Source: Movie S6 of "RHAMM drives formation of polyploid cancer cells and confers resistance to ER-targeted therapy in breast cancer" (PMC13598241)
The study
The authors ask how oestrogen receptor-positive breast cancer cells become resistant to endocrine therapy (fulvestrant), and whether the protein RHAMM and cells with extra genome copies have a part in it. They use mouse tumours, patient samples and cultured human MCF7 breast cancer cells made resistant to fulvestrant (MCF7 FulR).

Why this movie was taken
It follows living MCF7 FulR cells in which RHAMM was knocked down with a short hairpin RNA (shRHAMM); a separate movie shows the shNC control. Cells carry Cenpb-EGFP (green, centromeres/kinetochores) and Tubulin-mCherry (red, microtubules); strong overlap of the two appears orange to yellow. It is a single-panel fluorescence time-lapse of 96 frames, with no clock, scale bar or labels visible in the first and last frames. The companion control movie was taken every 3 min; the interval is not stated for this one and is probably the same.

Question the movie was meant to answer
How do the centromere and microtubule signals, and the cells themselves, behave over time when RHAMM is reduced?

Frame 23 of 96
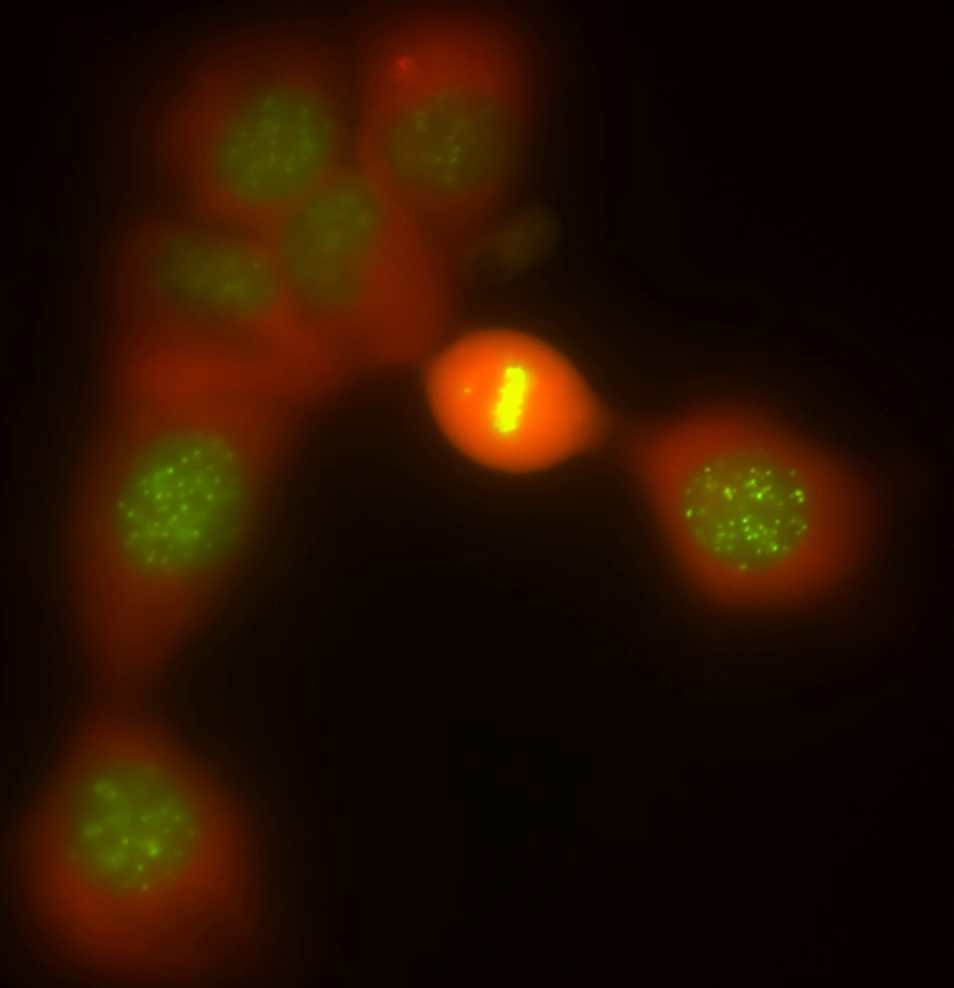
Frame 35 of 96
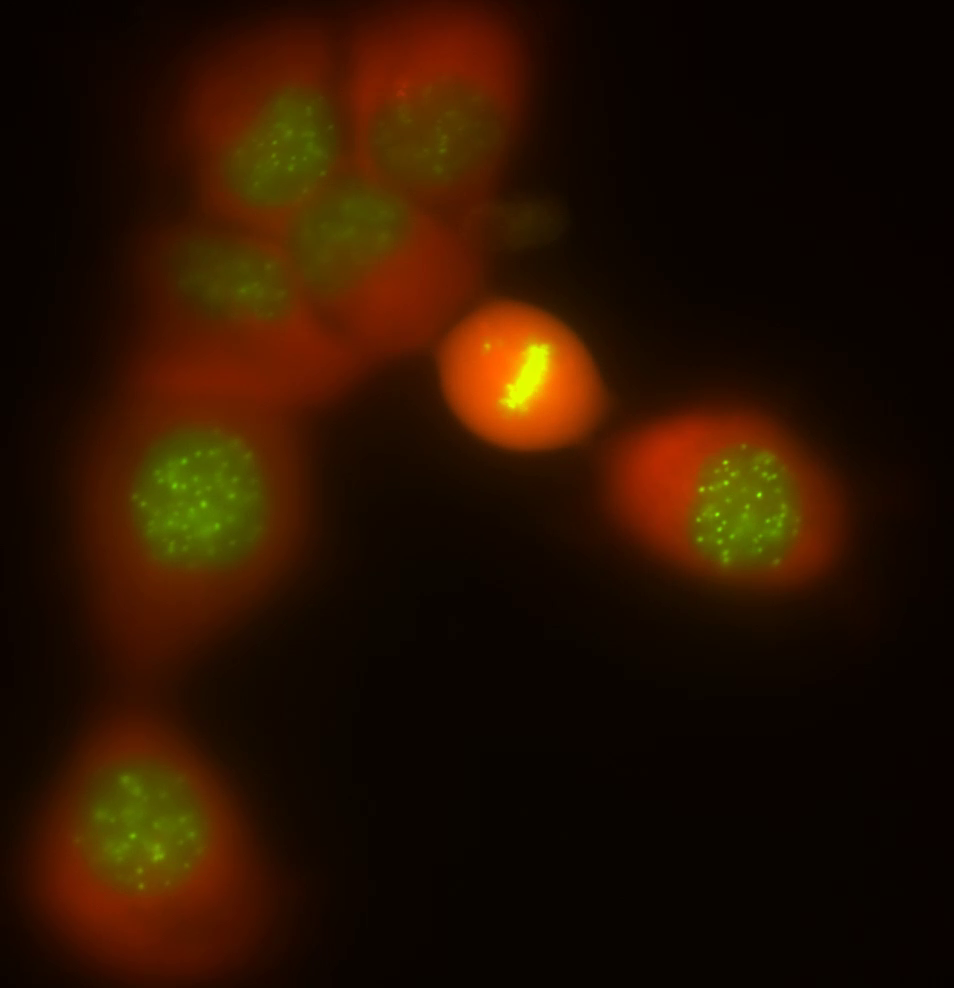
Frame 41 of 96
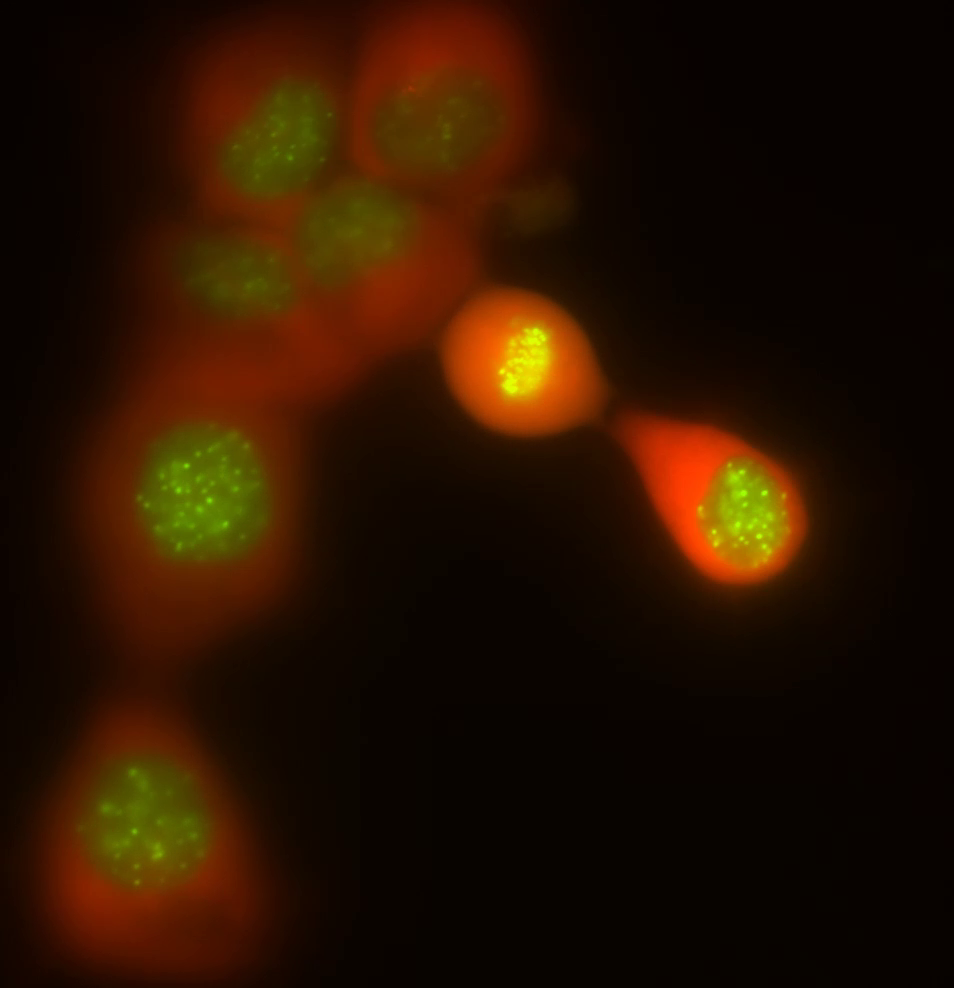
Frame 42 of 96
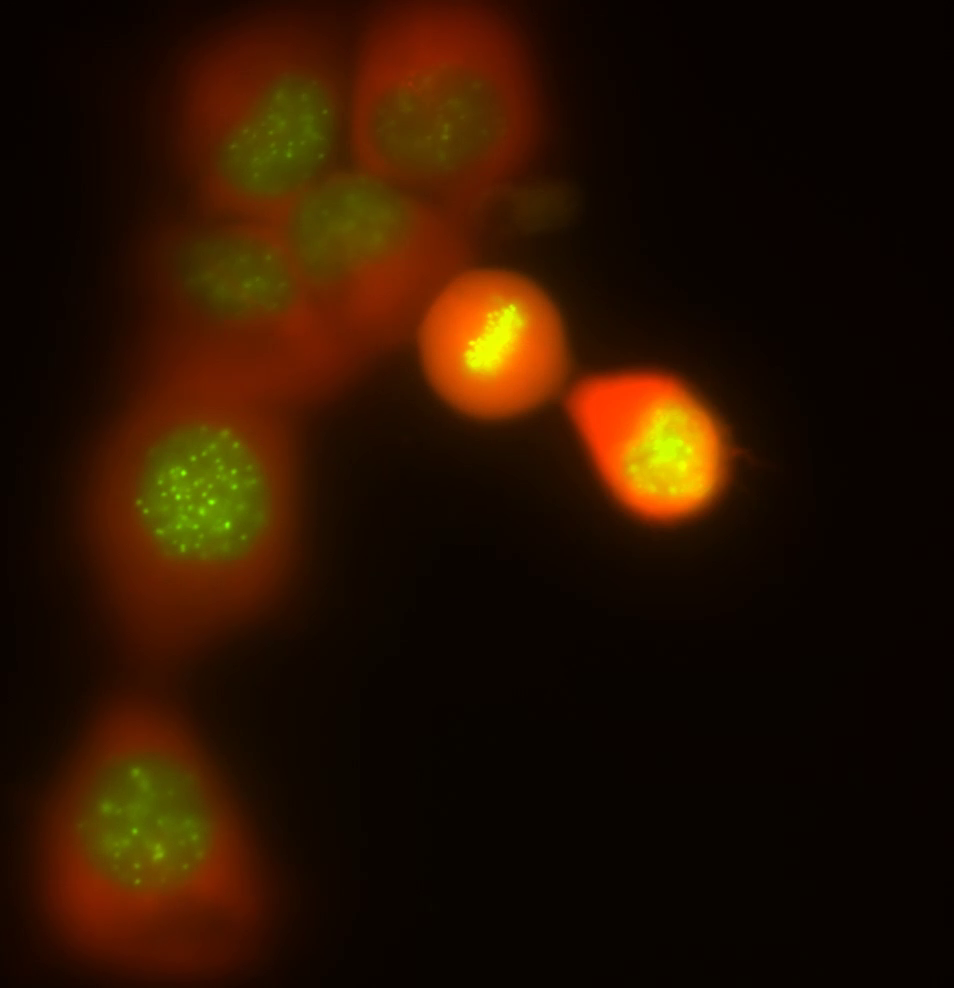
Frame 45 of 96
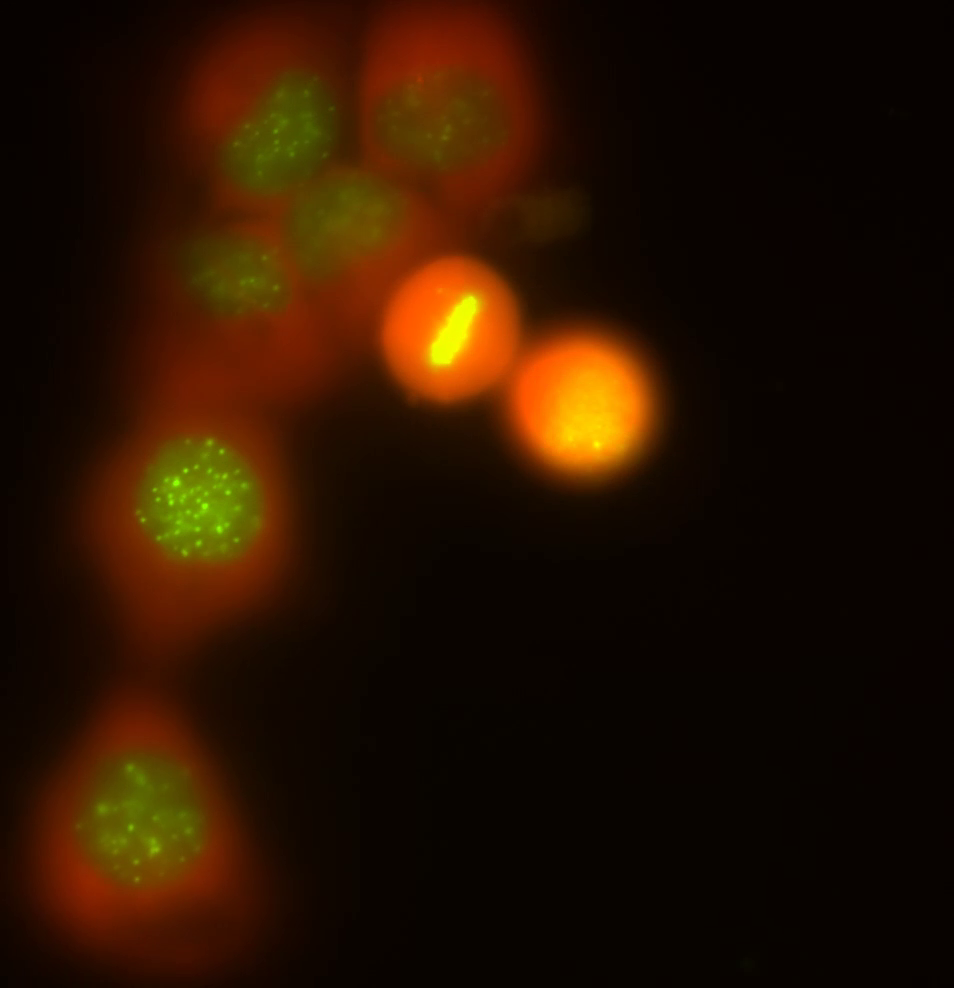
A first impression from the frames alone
The daughter with the possible micronucleus is the one on the pole side where the last chromosome was stranded. The frames show the last off-plate centromere signal staying near the cluster-facing pole for a long stretch. A faint spot is still clear of the plate in frames 44-45, before anaphase at 57. From about frame 82 the cluster-side daughter has a small CENP-B patch beside its main nucleus. The notes treat these as separate. Inference: a chromosome that never aligned could be inherited with both chromatids at that pole and be wrapped as a micronucleus, with no lagging chromosome visible at anaphase. That would mean anaphase began despite an unaligned chromosome (weak signalling or mono-orientation), so an apparently clean bipolar division could still produce aneuploidy. The same-side match has an even chance of being coincidence, and the patch could belong to a cluster cell.

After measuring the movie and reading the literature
Stray chromosome and probable micronucleus: no link shown
In one dividing breast cancer cell, a stray centromere spot left a spindle pole and faded beside the other chromosomes before the cell split, and a small nucleus-like body later parted from the opposite end of the nucleus in the same-side daughter, so the movie does not show that the one became the other.

What could not be tested comes first: there is one division, apparently a single focal plane, no DNA or lamin marker, and no usable control. Of three cells seen in mitosis only one divides; S5 has no trackable centromeres and S2 no centromere marker.

The first reader joined two events in that division: a centromere spot stranded near the cluster-facing pole, and a CENP-B patch later seen in the daughter on that side. Both are real. The join is not supported.

In frames 23-36 the spot stays 44-51 px from the plate centre along the spindle axis. It then moves in, to 37 px at frames 37-38 and 19-28 px at 40-43. In all seven frames 44-50 a fainter spot, probably the same, sits beside the upper end of the plate, no longer near the pole. It drops to background at frames 51-52. The simple reading is late congression into the plate. Against this, the plate itself loses focus: its edge sharpness is about 15% lower at 51-52 than at 44, and about 40% lower at 56. Absence in frames 53-56 therefore means little, and the spot may have left the focal plane. Anaphase follows at 57.

The patch is present in all fifteen frames 82-96 and moves with the daughter. Its diffuse body with puncta suggests a micronucleus. Exclusion of tubulin, which would strengthen that, was not significant, and an EGFP aggregate remains possible because S5 contains some.

The patch parts from the lower tip of the nucleus at frames 80-82, whereas the last spot lay at the upper end of the plate. The long axis does not flip in the image plane between. Rotation about the spindle axis, or a micronucleus hidden by the nucleus, could still rescue the link. No separate patch was seen earlier, a fair test only from about frame 69. A same-side match has an even chance of coincidence.

The paper presents this movie as classical mitosis and, in the passages read, mentions neither event. Fig. 3H could not be displayed.

The route proposed is published: misaligned chromosomes in breast cancer lines can persist into anaphase and sometimes form micronuclei (PMC10035514; also PMC9066052), and late-aligning chromosomes lag more often (PMC6359495). What remains is modest: one division offered as clean contains a long alignment delay and a probable micronucleus. Cause, checkpoint state and any role of RHAMM are untested.

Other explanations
1. First reader's: chromosome unaligned at anaphase, both chromatids to one pole, wrapped as a micronucleus. About 10%. For: same side; spot off the plate in 7 of 7 frames 44-50; focus loss leaves 53-56 uninformative; published mechanism. Against: it had left the pole; absent at 51-52; patch parts from the opposite end.
2. Late-aligning chromosome mis-attached and missegregated. About 13%. For: late-aligning chromosomes lag more often (PMC6359495). Against: no lagging spot seen in frames 58-60, though anaphase is blurred and sampling probably 3 min.
3. Patch is a CENP-B-EGFP aggregate, not DNA. About 15%. For: EGFP aggregates in S5; tubulin exclusion not significant: red signal in the body was at the 10-89th percentile of nearby cytoplasm over 15 frames, and above the cytoplasm mean in several early ones. Against: diffuse body plus puncta; a faint dark spot at or near it in frames 91-96.
4. Patch in a cluster cell overlapping in depth: low, not given its own share; it lies within the daughter's outline and moves with it.
5. Compression or single-frame noise: excluded by 15 of 15 frames.
The explanation above and rivals 1-3 add to 100%.

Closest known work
Nearest: PMC10035514 (opened, passages). Breast cancer lines including MCF7, with live imaging in Cal51/T47D: some misaligned chromosomes align before anaphase; of those still misaligned, most rejoin the main DNA and some form micronuclei (31.3%). Same: the whole proposed route. Differs: H2B marker, many cells, no RHAMM. Left as new: only the RHAMM-knockdown, fulvestrant-resistant setting, in one unproven case.
PMC9066052 (opened, passages): ensheathed misaligned chromosomes delay mitosis, missegregate and form micronuclei; RPE-1 and DLD-1.
PMC6359495 (opened, passages): late-aligning chromosomes lag more often; matches rival 2.
Seen in search only, not opened: PMC9101661 (polar chromosomes review), PMC6679434 (CENP-B-GFP micronuclei in HeLa), PMC12803952 (HMMR in spindle alignment).

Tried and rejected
Patch photometry drifted onto the main nucleus; replaced by tracking constrained by the nuclear mask. First injection used a mis-centred plate; repeated on tracked plates. Tubulin exclusion as proof of a micronucleus: rejected, not significant. Focus test weakened my own claim that the spot was absent for six frames; narrowed to two. Duplicate check: no repeated frames; frame 41 to 42 changes most (4.35) while the cluster shifts 0.5 px, so mainly the right-hand cell rounding. Counting centromeres in the daughters was not attempted: foci merge and the sister touches a very bright cell.

